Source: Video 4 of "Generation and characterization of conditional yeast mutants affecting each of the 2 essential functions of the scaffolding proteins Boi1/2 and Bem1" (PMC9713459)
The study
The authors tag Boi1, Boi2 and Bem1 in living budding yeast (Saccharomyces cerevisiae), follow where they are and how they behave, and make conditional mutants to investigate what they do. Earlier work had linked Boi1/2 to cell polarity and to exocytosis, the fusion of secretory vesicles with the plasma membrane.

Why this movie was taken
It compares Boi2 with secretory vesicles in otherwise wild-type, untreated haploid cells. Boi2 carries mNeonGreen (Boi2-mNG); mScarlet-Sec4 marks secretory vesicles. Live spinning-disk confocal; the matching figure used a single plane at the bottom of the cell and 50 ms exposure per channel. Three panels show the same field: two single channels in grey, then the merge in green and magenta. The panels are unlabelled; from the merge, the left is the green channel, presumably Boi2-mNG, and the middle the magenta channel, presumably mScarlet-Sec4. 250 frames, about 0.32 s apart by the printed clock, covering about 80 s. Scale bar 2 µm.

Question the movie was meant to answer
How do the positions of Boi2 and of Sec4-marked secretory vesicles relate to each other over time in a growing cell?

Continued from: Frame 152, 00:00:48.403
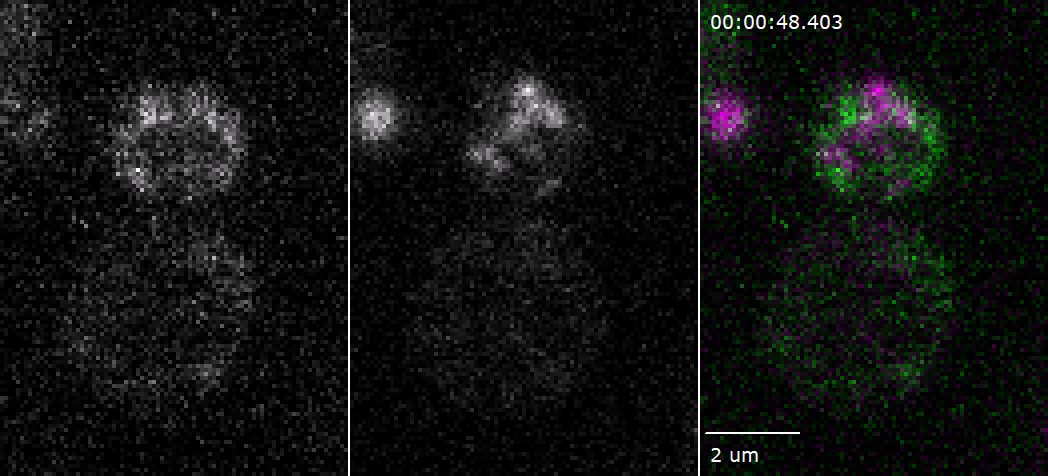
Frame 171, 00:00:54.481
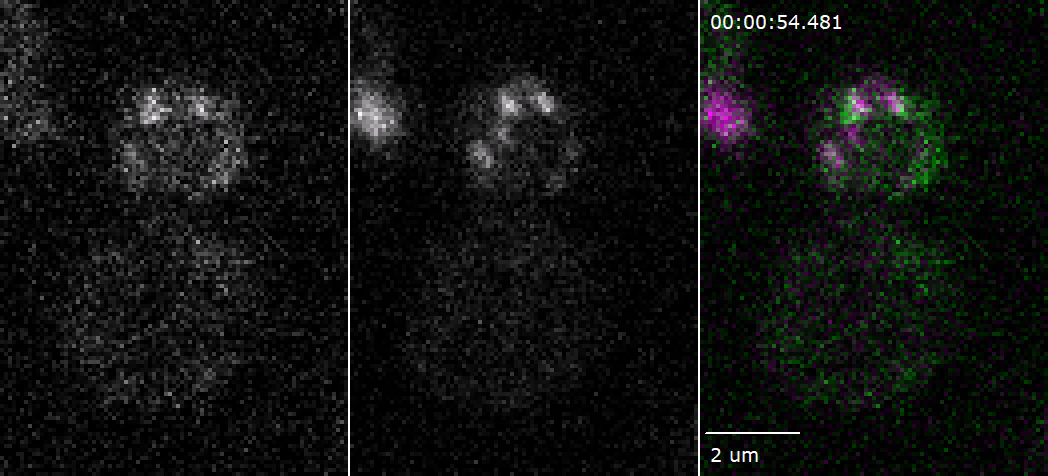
The bud breaks up its tip vesicle cluster and regathers vesicles at two sites that largely coincide with distal Boi2 patches. Sec4's tip focus weakens by 49.4 s and is lost in a broad band by 50.3 s, as the Sec4 just inside it brightens, so vesicles probably moved inward rather than toward the tip. Sec4 then draws into an oblique streak, brightens at its inner end by 52.6 s, and resolves into two compact foci about 0.7 µm apart from 53.5 s. Splitting or sliding of the cluster, or separate losses and arrivals, would fit.

Boi2 kept its patch on the neighbour-facing side of the tip throughout and the other less steadily, so Boi2 preceded Sec4 at the first site at least. That fits capture at pre-existing scaffold sites, though chance overlap remains possible.

The neighbour-side flank's vesicle focus has now lasted about 8 s, changing shape and increasingly overlapping Boi2. That is longer than the roughly 5 s reported for one tethered vesicle (PMC9671497), so it more likely holds several vesicles, or a succession of them, at one site. Boi2 also remains broad along the far flank, where Sec4 is only faint, so Boi2 alone does not hold vesicles there.

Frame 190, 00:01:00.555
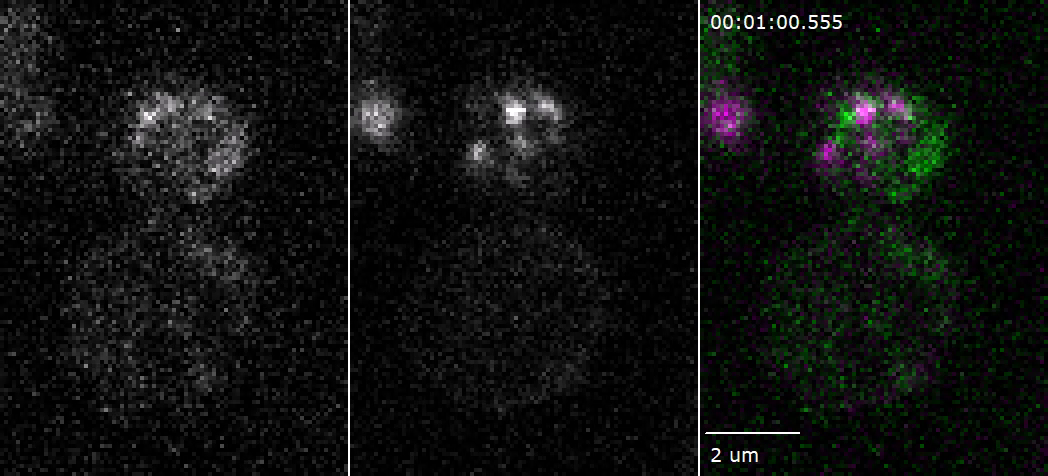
The bud holds vesicles at three cortical sites for the whole six seconds, its steadiest stretch so far, while Boi2 thins or regroups beneath two of them. Both distal Sec4 foci stay within a few tenths of a micrometre of where they were. The one nearer the neighbouring cell brightens from about 57.7 s, probably by gaining vesicles, while its partner stretches along the cortex. The neighbour-side flank focus, now about 14 s old, shrinks but persists. One vesicle is reported to stay tethered only about 5 s, whereas Boi2 patches last a median of 16.5 s and longer vesicle foci arise at hot spots of repeated tethering (PMC9671497). These sites therefore look more like hot spots exchanging vesicles than single long tethers, although the exchange itself is unseen.

Boi2's strong patch under the brightening focus loosens into smaller spots, the clearest now about 0.4 µm toward the neighbour-side flank, and Boi2 under the flank focus fades. Vesicles therefore stay clustered after dense Boi2 has moved or dispersed, so the increasing overlap I noted at that flank did not last. If Boi2 helps capture them, sustained dense clusters are not needed to hold them.

Boi2 remains strong along the far flank, still with little Sec4, while faint vesicle signal gathers in mid-bud by 60.6 s, perhaps newly delivered.

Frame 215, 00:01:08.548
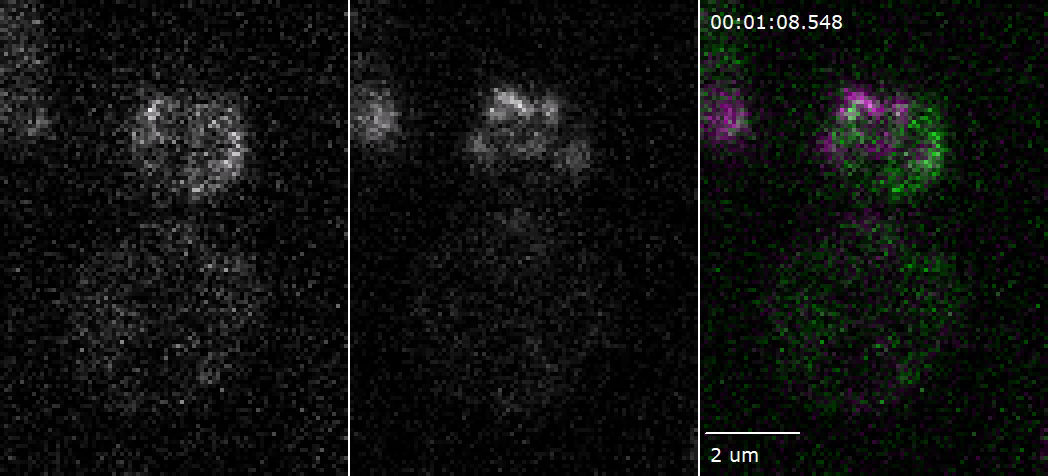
The bud breaks up its steady vesicle arrangement and starts to gather vesicles on the Boi2-rich far flank. Faint Sec4 appears there from about 64.7 s and becomes a weak but compact focus by 68.5 s, along the inner edge of Boi2's arc. Boi2 held this cortex long before vesicles gathered, so it may prepare membrane for capture, though what triggered the arrival is unseen.

Distally, the brightest Sec4 focus spreads by 61.8 s, and its main peak lies about 0.4 µm nearer the neighbour-side flank, on the Boi2 spot. Their separation at 60.6 s was therefore brief and weakens my claim that vesicles stay held without dense Boi2. The cluster then forms a doublet and, by 68.5 s, a bar reaching into Boi2-poorer cortex, so vesicles probably redistribute locally.

The neighbour-side flank focus turns diffuse by 64.7 s and only partly recovers. Fusion is possible, but the neighbour's cluster also dims and the mother's diffuse Sec4 keeps falling steadily, so bleaching contributes and focal drift may too.

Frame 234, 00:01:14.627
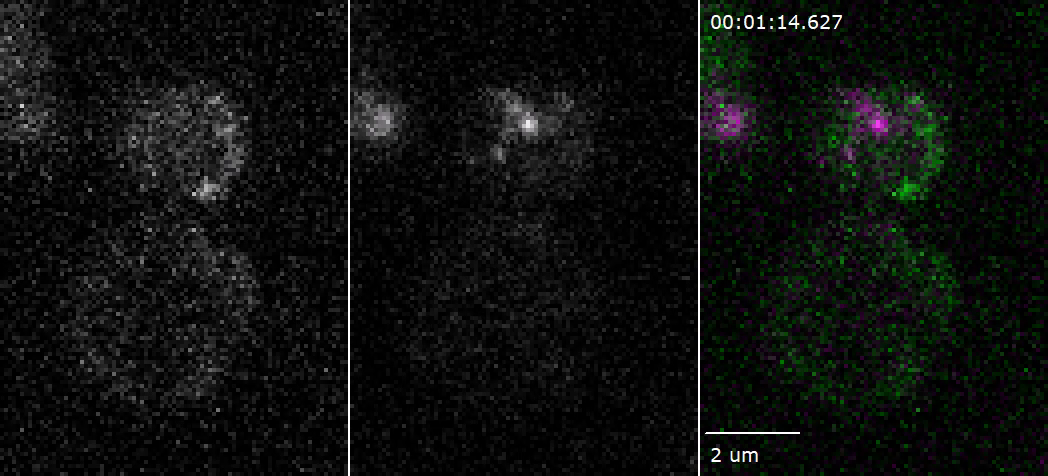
The bud gives up most of its cortical vesicle sites and concentrates Sec4 in one cluster in its Boi2-poor interior. The distal bar breaks into separate foci, regroups into a short oblique streak by 73.7 s, and a second later peaks about 0.4 µm farther inward. That suggests local regrouping, perhaps along actin. Meanwhile the bud's overall Sec4 drops by about a fifth, faster than the slow bleaching seen in the mother. Vesicles are therefore probably fusing or leaving this plane as well as regrouping. The neighbour's Sec4 cluster recovers slightly, so its dimming was not bleaching alone.

The far-flank vesicle focus fades by 70.5 s, so it was a brief visit, while Boi2 keeps its arc there. Signal spreads along this flank from the neighbouring distal focus at 72.7 s, then weakens. The neighbour-side flank Sec4 recompacts slightly inward and shrinks.

Boi2 briefly brightens beside the distal vesicles at 69.5 s, disperses by 71.7 s, then concentrates near the neck by 73.7 s without a matching Sec4 focus. Boi2 clusters can therefore form without visible vesicle accumulation. Boi2 in the bud has nevertheless declined by about a third since 44 s while the mother's stayed level, so bleaching is not the cause; loss from the cortex or movement of the bud against the plane would fit.

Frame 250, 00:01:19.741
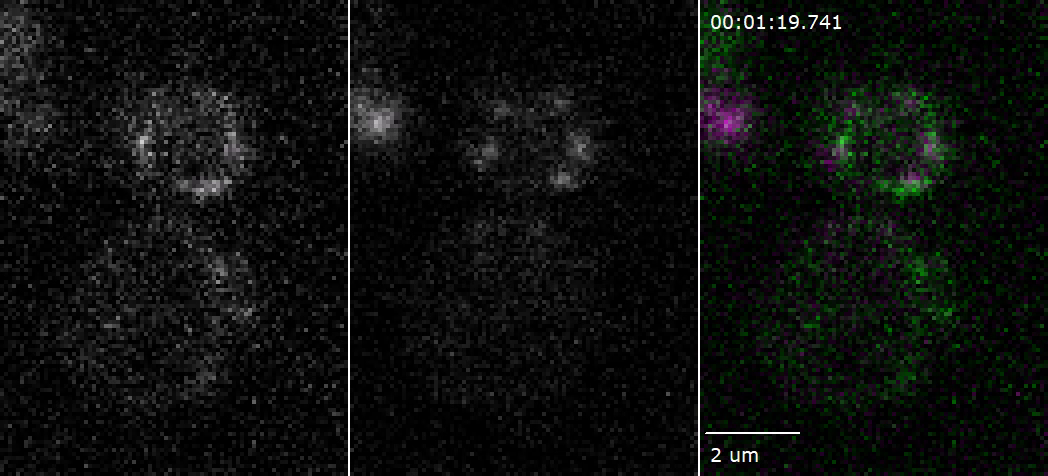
The bud empties its interior vesicle cluster and ends with vesicles around the cortex, three of their sites meeting strong Boi2. Between 74.6 and 75.6 s the inner Sec4 peak stretches into a streak and re-forms about 0.9 µm away beside the far flank, where it stays on Boi2's existing arc. The streak joins the two positions at 75.3 s, so vesicles probably travelled outward, most likely along actin. The bud's overall Sec4 falls by a further fifth to a quarter by 77 s while the mother's changes much less, which would fit fusion but also exit from the plane.

A fainter Sec4 focus appears beside the neck at 75.6 s and moves about 0.4 µm along the neck-side cortex by 78.5 s, then holds still against the Boi2 patch formed earlier. It is probably a delivery from the mother, captured at Boi2 already in place. At the neighbour-side flank the order reverses: Sec4 is present throughout, and Boi2 beside it becomes dense at about 77.2 s, weakens, and is dense again at 79.7 s.

Over the whole movie, Boi2 looks less like vesicle cargo than a dynamic cortical scaffold that vesicles repeatedly visit. Individual sites show both orders, but on average vesicles gather where Boi2 has been for the preceding seconds, much more than Boi2 gathers where vesicles have been. Fusion itself was never proven.

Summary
The bud grows by receiving secretory vesicles, and Boi2 lines its cortex as a shifting scaffold on which vesicle clusters form, move and disperse. Both proteins were richer in the bud than the mother throughout, although 80 s is too short to show clear bud growth. At 0 s Sec4 clustered distally, while a strong neck-facing Boi2 patch had little Sec4. Vesicles gathered on that patch from about 6 s and clearly by 14.5–18.7 s, and shared a compact site with Boi2 around 25.7–28.6 s. Boi2 left that site by 29.9 s, and the vesicle focus vanished about a second later, by 31.1 s. From 32 to 42 s the bud's Sec4 rose by about 60%, while mother Sec4 and bud Boi2 stayed nearly level; many vesicles occupied the Boi2-poor interior at 36–40 s. They then returned toward the cortex, with two distal foci meeting Boi2 patches at 54.5 s and three cortical sites lasting to about 60.6 s. After another interior cluster at 74.6 s, vesicles ended around the cortex at 79.7 s, several meeting Boi2. Single vesicles tether for about 5 s in other work (PMC9671497), so foci lasting 8–14 s probably mark sites used by several vesicles. Sec4 bleached steadily, by about 60% in the mother; Boi2 in the bud fell by a third after 44 s without a matching fall in the mother.

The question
Largely answered for position, only partly for function. Boi2 and Sec4 share the bud and often meet at the cortex, but their dense clusters overlap only partly and briefly. Their fine patterns correlate modestly (about 0.3), clearly above the near-zero value when one pattern is rotated by 60° or more about the bud's centre, so chance overlap is unlikely to explain it all. Overlap is clearest at 25.7–28.6, 41.7, 54.5 and 79.7 s; separation at 0 s and at 36–40 s. The order is asymmetric. Boi2's pattern resembles Sec4's ten seconds later (about 0.28) far better than Sec4's resembles Boi2's ten seconds later (about 0.07), and this holds in each third of the movie, although not at every site (neighbour-side flank, 77 s). Boi2 thus tends to mark membrane before vesicles gather. This agrees with a report that many, but not all, vesicles tether at Boi2 puncta and that Boi2 patches outlive single tethering events (PMC9671497). It favours a cortical scaffold visited by vesicles over vesicle cargo. The movie cannot show whether Boi2 captures vesicles or promotes fusion: it is one bud, probably one plane, vesicles may leave focus, and there is no fusion marker.

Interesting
First, the mother keeps two lasting Boi2 patches through the whole movie: a band along the bud-facing part of one flank, and a compact spot near the end away from the bud. The band lacks a matching Sec4 focus; the spot has a faint Sec4 enrichment, clearest early. Boi2 may stay on mother membrane without vesicle delivery, and the spot could be an old division site, since Boi1/2 bind the polarity protein Nba1 (PMC7409549). I am fairly sure of the Boi2 signal, less of its cortical location. Z-stacks with membrane and bud-scar markers, an untagged control and lipid-binding mutants would test it.

Second, vesicles cluster in the Boi2-poor bud interior (36–40, 74.6 s), the first time during the rise in bud Sec4. They may wait on actin or motors before tethering. Confidence is low to moderate, because cortex above or below could be involved. Fast volumetric imaging with Myo2, exocyst and actin markers, plus brief latrunculin treatment, would help.

Third, Boi2 tends to come before vesicles, and at the neck-side site it left before the vesicles were lost (28–31 s). Boi2 may license a site and then be released, perhaps as Cdc42 or Bem1 moves on. I am fairly sure of the order in this bud, unsure of its cause and generality. Repeating the analysis in many buds with an exocyst and an active-Cdc42 reporter, and after blocking secretion in a sec mutant, would separate these influences.

